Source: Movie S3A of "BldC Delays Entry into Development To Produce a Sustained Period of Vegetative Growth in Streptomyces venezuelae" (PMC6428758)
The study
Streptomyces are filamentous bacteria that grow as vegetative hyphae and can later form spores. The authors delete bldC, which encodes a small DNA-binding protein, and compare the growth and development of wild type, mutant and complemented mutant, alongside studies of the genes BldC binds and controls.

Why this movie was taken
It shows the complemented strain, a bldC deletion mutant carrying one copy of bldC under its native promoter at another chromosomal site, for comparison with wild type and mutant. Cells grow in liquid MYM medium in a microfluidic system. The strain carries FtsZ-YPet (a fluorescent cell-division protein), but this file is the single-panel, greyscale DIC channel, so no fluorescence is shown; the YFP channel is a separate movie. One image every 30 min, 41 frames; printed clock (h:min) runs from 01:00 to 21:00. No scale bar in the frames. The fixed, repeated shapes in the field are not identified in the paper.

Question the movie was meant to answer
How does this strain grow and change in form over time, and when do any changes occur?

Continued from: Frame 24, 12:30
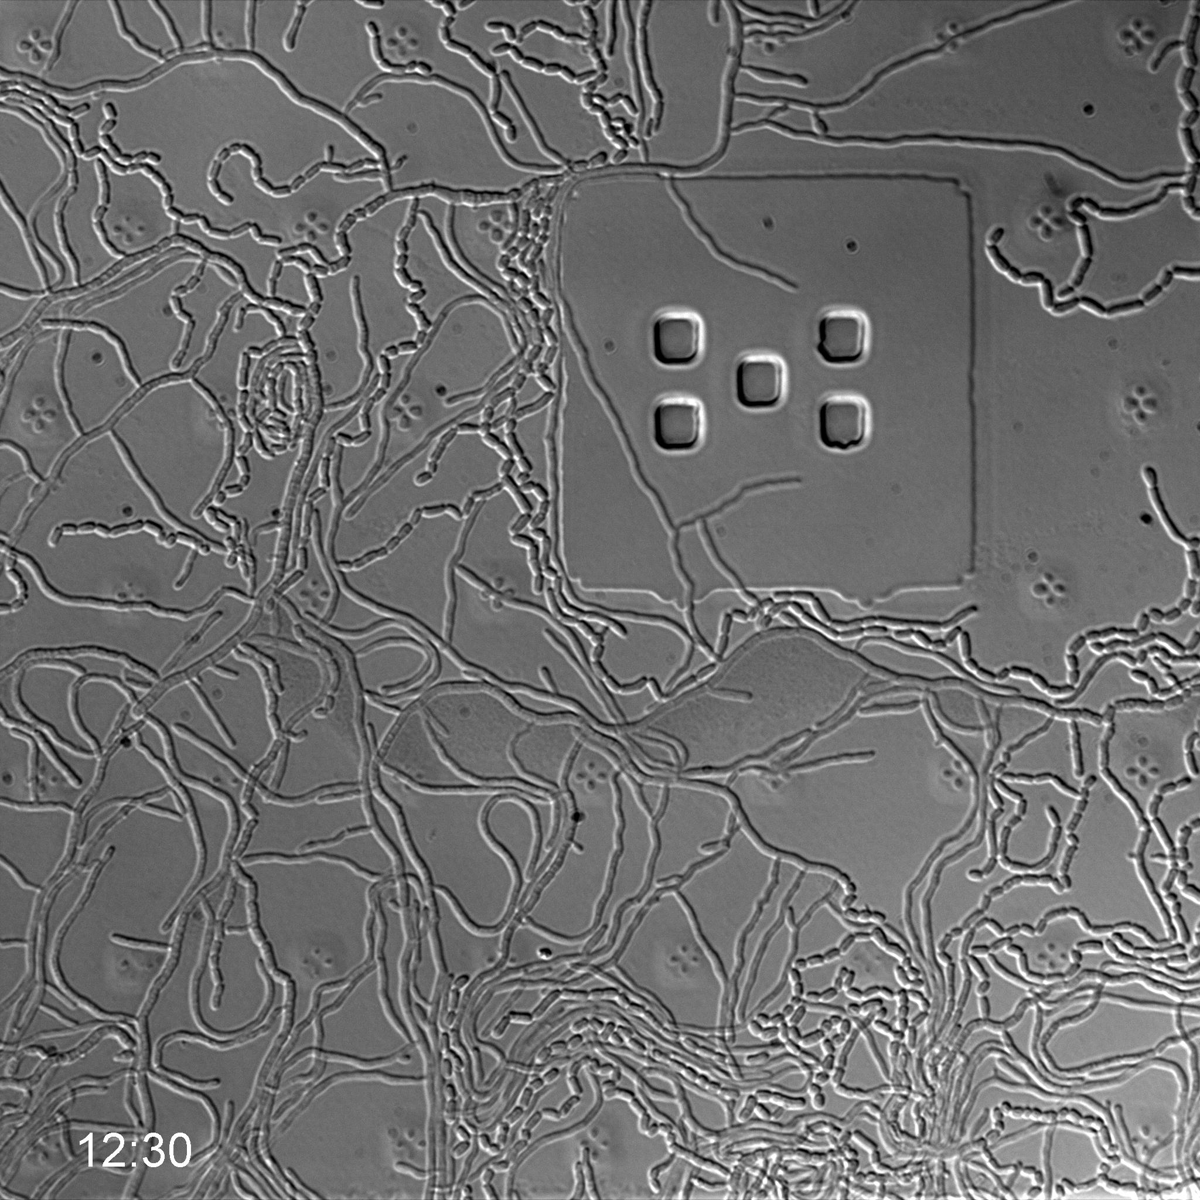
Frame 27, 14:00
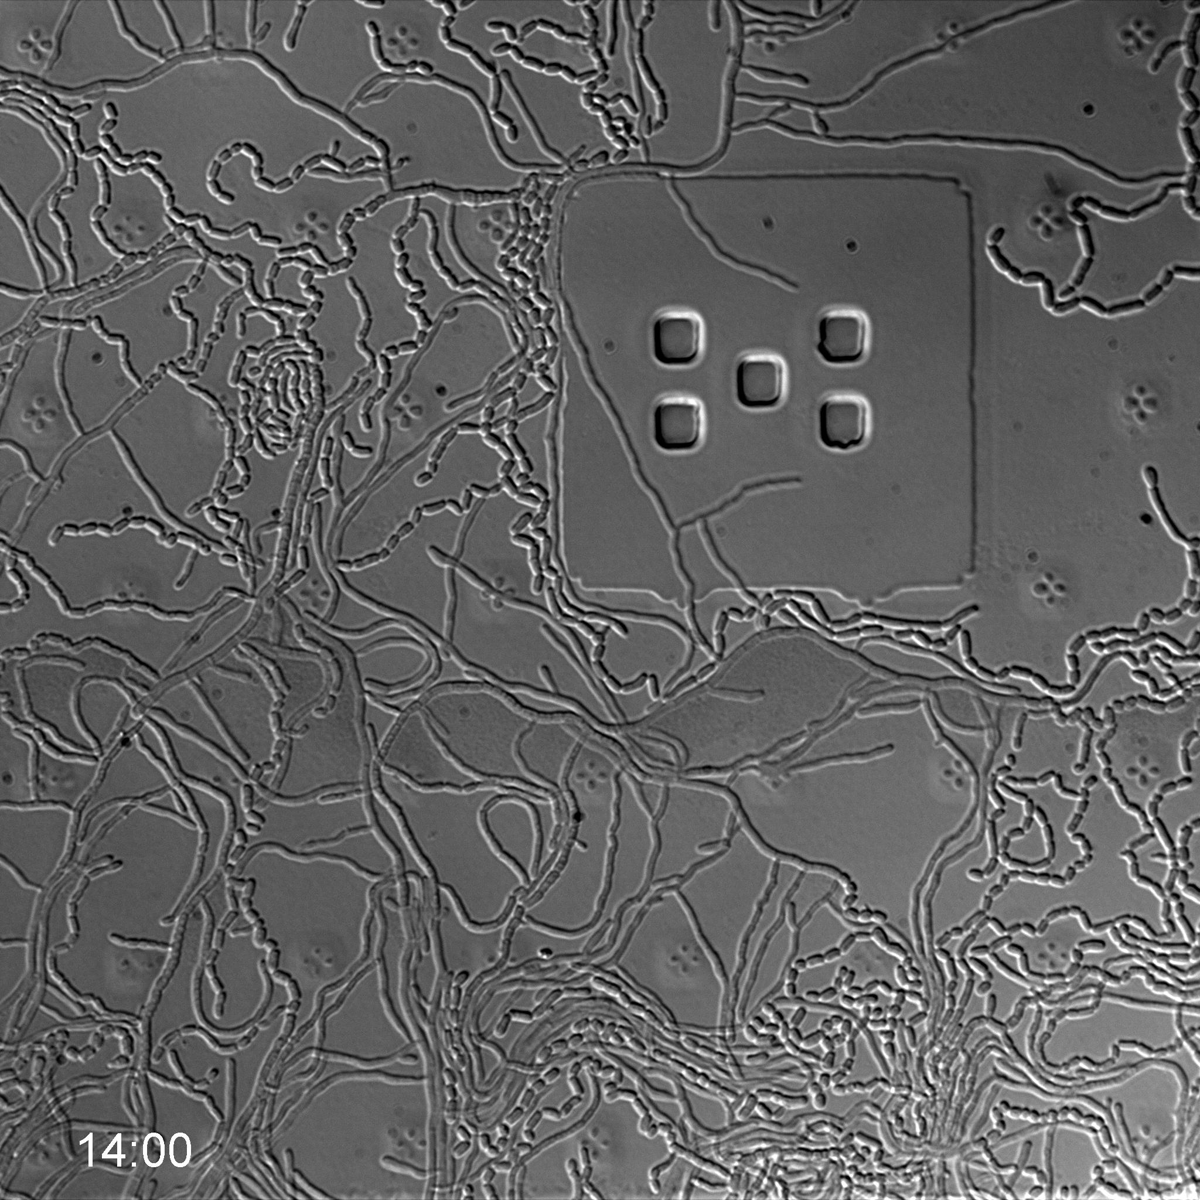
Extension is ending across much of the mycelium while segmentation recruits more hyphae. Tips inside the square no longer advance, and the isolated tip in the granular pocket below it creeps only slowly. The square's hyphae stay smooth, so growth arrest alone does not yet mean visible division. The companion FtsZ-YPet movie separates them: the long lower hypha and its branches carry FtsZ ladders at 12:30–14:00, whereas the upper one stays dim with none. The lower hypha has therefore entered the division program but not visibly parted; the upper one has simply stopped.

The convoluted hypha near the right side shows the next stage: its remaining smooth stretches resolve into short beads by 13:00–13:30, and it then changes little. The long hypha beside it turns from smooth to zigzag by about 13:30. In the lower left, smooth until recently, an outer arc and several branches are now beaded; left of the square, the tight coil beside the old trunk breaks into short pieces. The program thus reaches new regions rather than only advancing older chains.

Earlier chains beyond the square's upper corner barely subdivide further, though their segments remain rather long for mature spores. Granular pockets appear beside newly segmented hyphae too, perhaps released material, while many thick trunks stay undivided.

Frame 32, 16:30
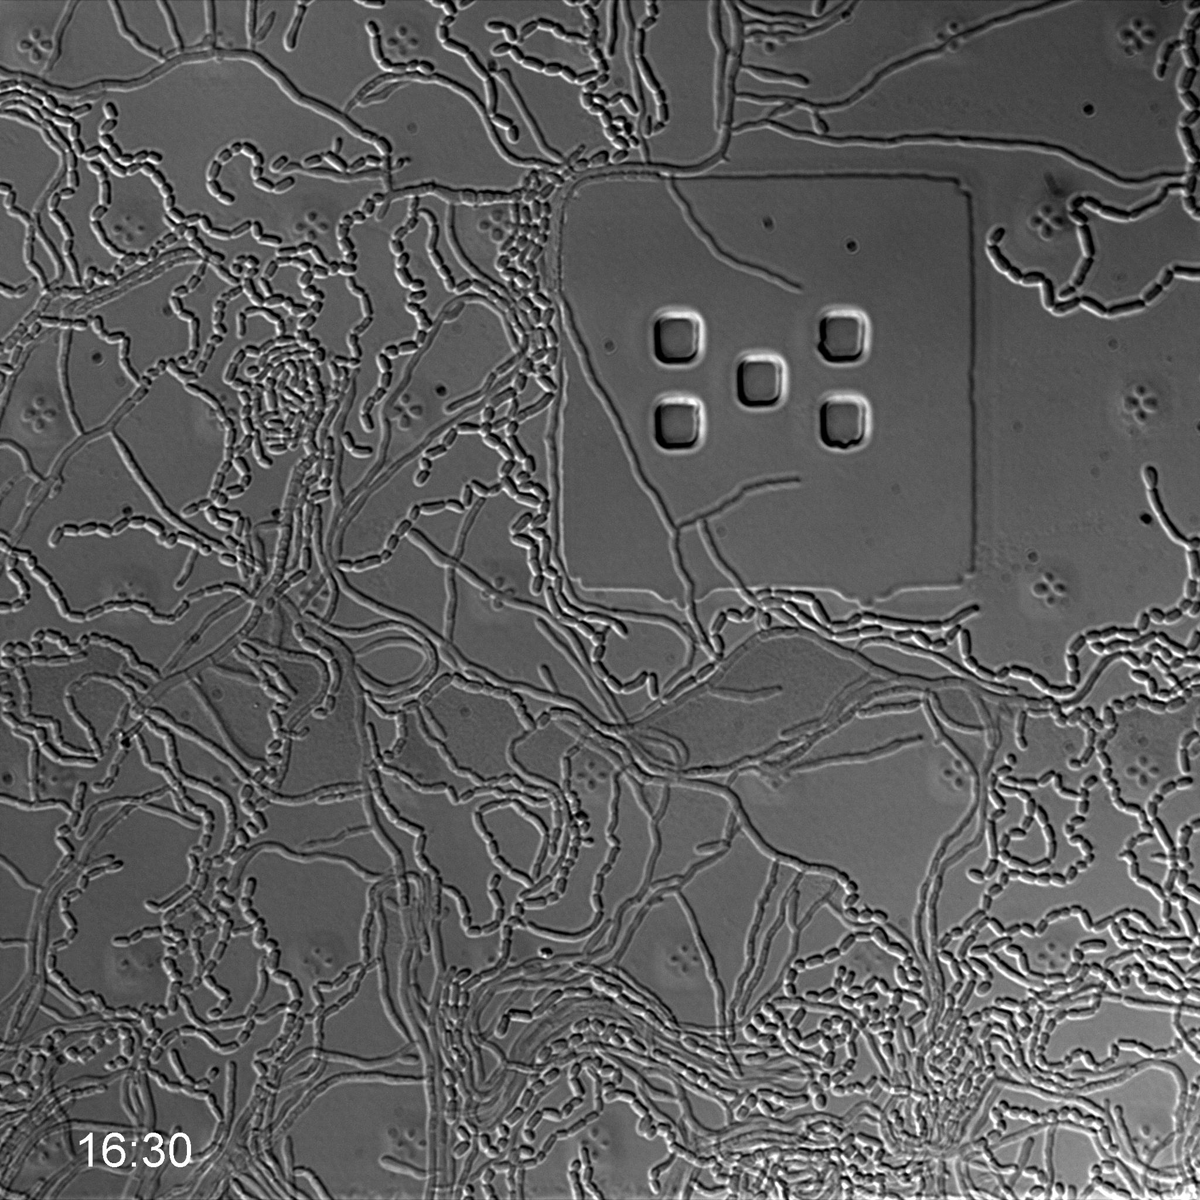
Sporulation-like division now moves into the lower-left and central mycelium, among the last large smooth areas. In the lower left, smooth branches turn zigzag and then beaded, mostly by about 15:30. The looped hyphae below the centre become angular with their first joints at 14:30 and are jointed along much of their length by 15:30–16:30. Again the joints appear at many points within an hour or two, as expected if FtsZ ladders close nearly together. The base of the lower-right tangle also resolves into short pieces.

Older chains barely change, so segmentation seems to end once a hypha has been cut up, and the compartments stay in chains rather than dispersing. Some faint old trunks divide too: closely spaced cross-lines appear by about 15:00 in one lying along the square's upper edge and in others at the far left, which stay straight, perhaps because neighbours hold them.

Hyphae inside the square remain smooth, although nearly arrested for several hours. Extension has not ended elsewhere. The isolated tip in the pocket below the square almost pauses by 15:00 and then moves faster again, while a second smooth hypha pushes into the same pocket from its other end. Hyphae thus enter division over many hours, and a few sites stay in, or return to, polar growth.

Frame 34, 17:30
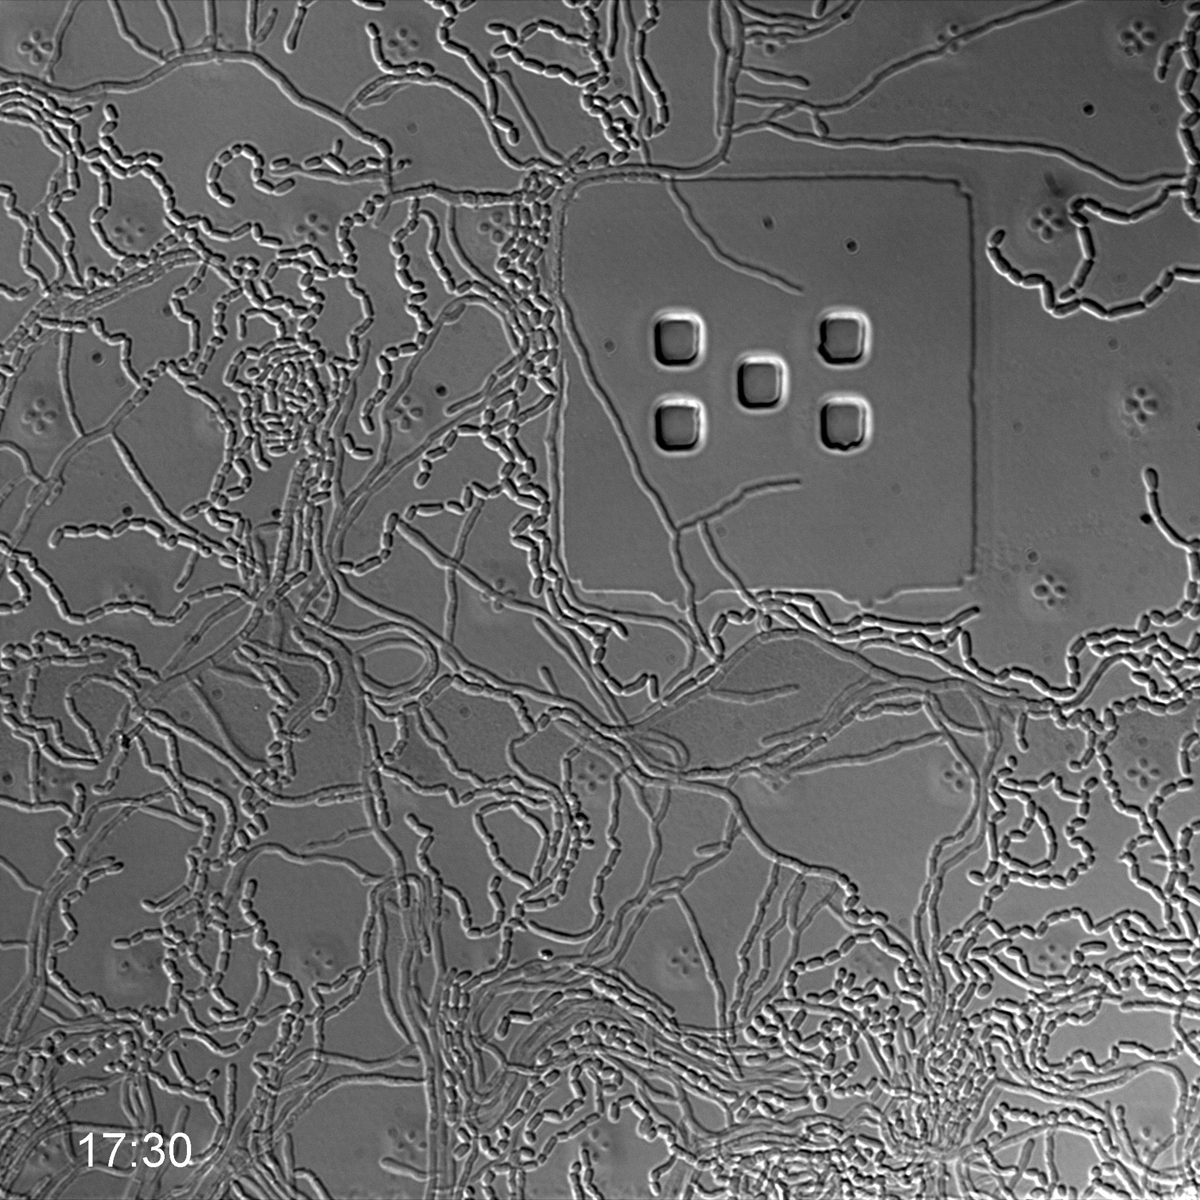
Sporulation-like division is now in its late, patchy phase, while new vegetative growth starts among the chains. At the far left, near the upper edge, slender hyphae that were smooth or only partly jointed around 16:30 become broken chains by 17:30. Faint joints also appear in some thin branches in the lower-central mycelium and left of the square, probably as late FtsZ rings finish their septa.

Below the centre, a newly segmented hypha parts from its neighbouring trunk by 17:00, leaving a free end. Separating compartments probably swing apart and relieve strain along the chain, so breakage here seems to follow division. Elsewhere the chains mostly hold together.

A smooth, narrow hypha emerges beside the coil left of the square at about 16:30 and extends toward the upper trunk, another appears in the lower left by 17:00, and a short one shows at the foot of the square by 17:30. The isolated tip in the pocket also speeds up, advancing several times faster than around 14:30. Some compartments have thus kept, or rebuilt, active polar growth sites, perhaps fed by material released from lysed neighbours. Hyphae inside the square neither extend nor segment visibly. Growth arrest, division and renewed extension therefore coexist in one mycelium.

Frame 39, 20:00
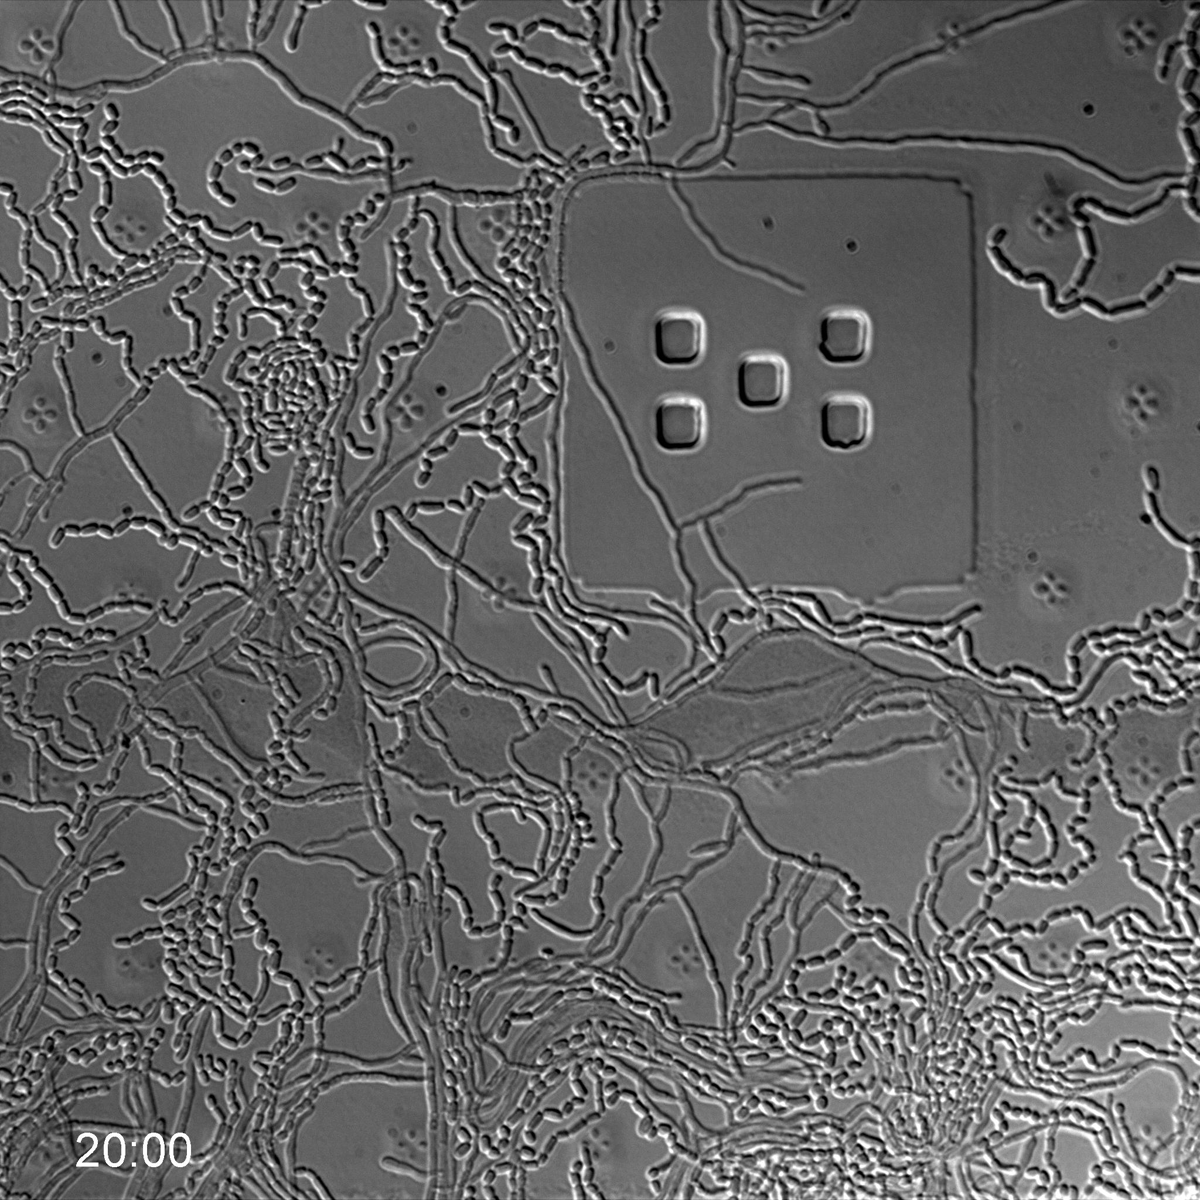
Two fates now run side by side: most of the mycelium finishes division, while a few smooth hyphae grow vigorously between the chains. The hypha beside the coil left of the square lengthens every half-hour toward the upper trunk. The tip in the pocket below the square moves faster than in the afternoon hours and reaches the opposite trunk by 20:00. A hypha at the foot of the square keeps extending, and the lower colony's long arm puts out a new side branch by 20:00. These tips are probably fed by nutrients freed from neighbours, though the movie does not show the source.

In the lower left, a smooth hypha growing upward meets a jointed chain by about 18:30, and the chain is pushed aside and folds; by 20:00 the loose loops there are a crowded heap of short, rounded compartments. Hinged joints probably let the chains buckle, but growing hyphae supply much of the push.

Thin branches at the far left and below the centre also become more jointed, so some septation is still being completed. A thick trunk left of the smooth loop shows offset joints, clearer by about 19:00; its long pieces could reflect parting at vegetative cross-walls rather than sporulation.

Hyphae inside the square still neither extend nor visibly divide. Pockets enclosed by hyphae look more distinct, and some hyphae below the square fade. Lysis could explain both, but DIC cannot prove it.

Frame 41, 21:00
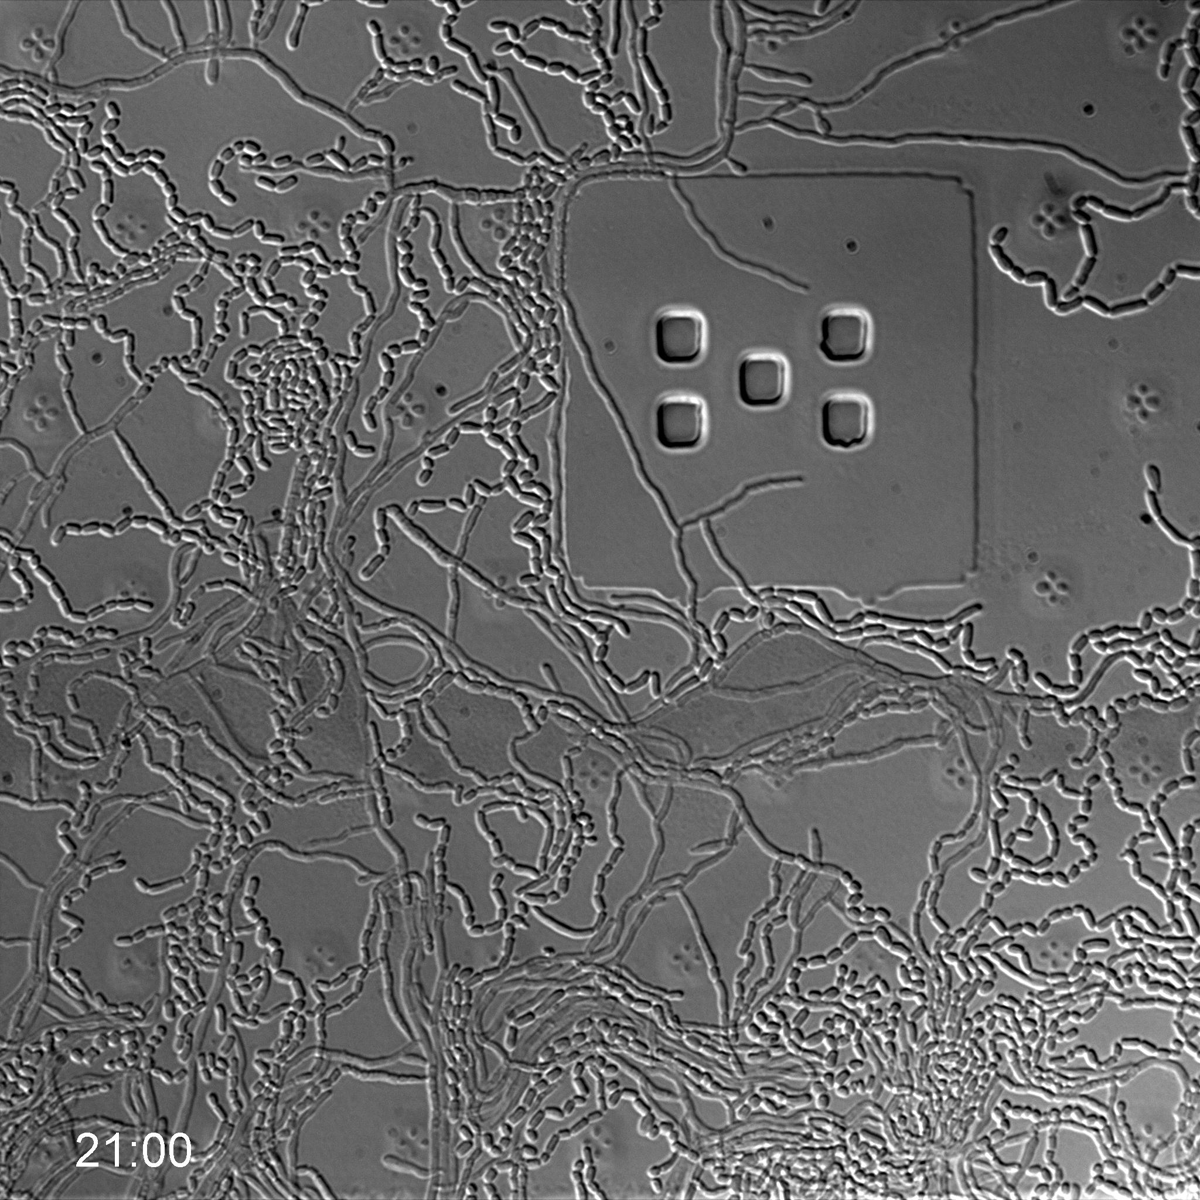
The mycelium ends the movie with the last septa finishing and vegetative outgrowth continuing among the chains. Below the square, the paired hyphae along the granular pocket are partly jointed at 20:00 and separate into a looser row of short, offset pieces by 21:00. Adjoining compartments probably part as their shared septal wall is cleaved. Meanwhile the new side branch on the lower colony's long arm lengthens about fourfold, the hypha beside the coil reaches the upper trunk, another crosses beneath the upper-left trunk, and the one at the foot of the square extends further. In the lower left, smooth hyphae lengthen through the heap and chains shift around them, so growth displaces cut chains there. Hyphae inside the square neither extend detectably nor divide, so arrest there has lasted about eight hours without visible sporulation.

Overall, this complemented strain grows by tip extension and branching, with the first tips stopping at about 08:00; sporulation-like segmentation becomes visible locally at 09:30–10:00 and converts most of the mycelium by about 17:00. From about 15:00–16:30 some hyphae extend again or anew. BldC at its second site is thus compatible with extensive growth before differentiation. DIC cannot show whether the compartments mature into spores or whether the new hyphae arise from them or from undivided hyphae.

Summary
*Streptomyces venezuelae* grows by adding wall at hyphal tips and multiplies those tips by branching; in sporulation, FtsZ ladders then divide filaments into compartments. At 01:00 this complemented strain is a short rod and a kinked, probably paired, filament. Existing poles elongate by 03:30, lateral branches bud from about 04:30, and by 08:30, with hyphae entering from outside, an extensive mycelium has formed. The first tips stop at about 08:00, and their hyphae become jointed by 09:30–10:00. Segmentation spreads by 12:30 and reaches most of the mycelium by about 17:00. Joints appear at many points along a hypha within an hour or two, as expected if many septa form nearly together. The companion FtsZ-YPet movie of the same field supports this, showing ladders from about 08:30 in hyphae that later joint. Chains fold and partly break, but few compartments disperse.

Commitment is local. Hyphae inside the large square stay smooth to 21:00, nearly arrested since about 12:30–13:00. From about 15:00–16:30, other smooth hyphae extend again or anew among the chains and are still growing at 21:00.

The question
The movie answers the question clearly for form and approximate timing. The strain grows as branching vegetative hyphae until the first tips stop at about 08:00; sporulation-like segmentation is visible from 09:30–10:00. The 01:00 and 08:30 frames show sparse cells becoming a smooth, branched mycelium; 10:00 shows the first jointed hypha; 12:30 shows widespread chains; 17:30 shows most of the mycelium converted; and 21:00 shows chains beside unsegmented and newly grown hyphae.

It answers only partly whether this is complete sporulation. The FtsZ ladders in the companion channel make sporulation septation likely, but spore maturity is not shown and many segments remain elongated. Rescue is supported for form: the companion mutant makes compact, dense mycelium, whereas this strain spreads as long, loosely spaced hyphae like the wild type. Timing is less clear. The wild-type hyphae viewed are mostly smooth at 12:30 and zigzag by 14:30, later than here, but the fields differ in crowding and each is a single movie.

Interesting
Late outgrowth: A smooth hypha emerging beside the coil left of the square at about 16:30 grows upward every half-hour and reaches the upper trunk by 21:00. Others grow in the lower left, at the foot of the square, in the granular pocket, and from the lower long arm. Frame-by-frame advance at their tips makes growth, rather than displacement, nearly certain. Some compartments may stay viable and resume growth, perhaps on nutrients released by neighbours; that cause is a guess. Label DivIVA and new wall, and trace each outgrowth to its parent compartment.

Arrest without parting: The lower hypha inside the square builds FtsZ ladders in the companion movie at about 12:30–14:00, yet never becomes jointed in DIC; the upper one builds none. Stopping, ring assembly and separation can therefore come apart. The difference is clear, its cause is not: nutrients, age, signalling or the chamber there may matter. A membrane or wall stain would show whether the rings made septa.

Granular pockets: Material between trunks becomes clearer by 12:30 and persists to 21:00, perhaps from lysis or secretion. The pockets are clear; their origin is uncertain. Test with a membrane-impermeant DNA dye, a cytoplasmic reporter and matrix stains.

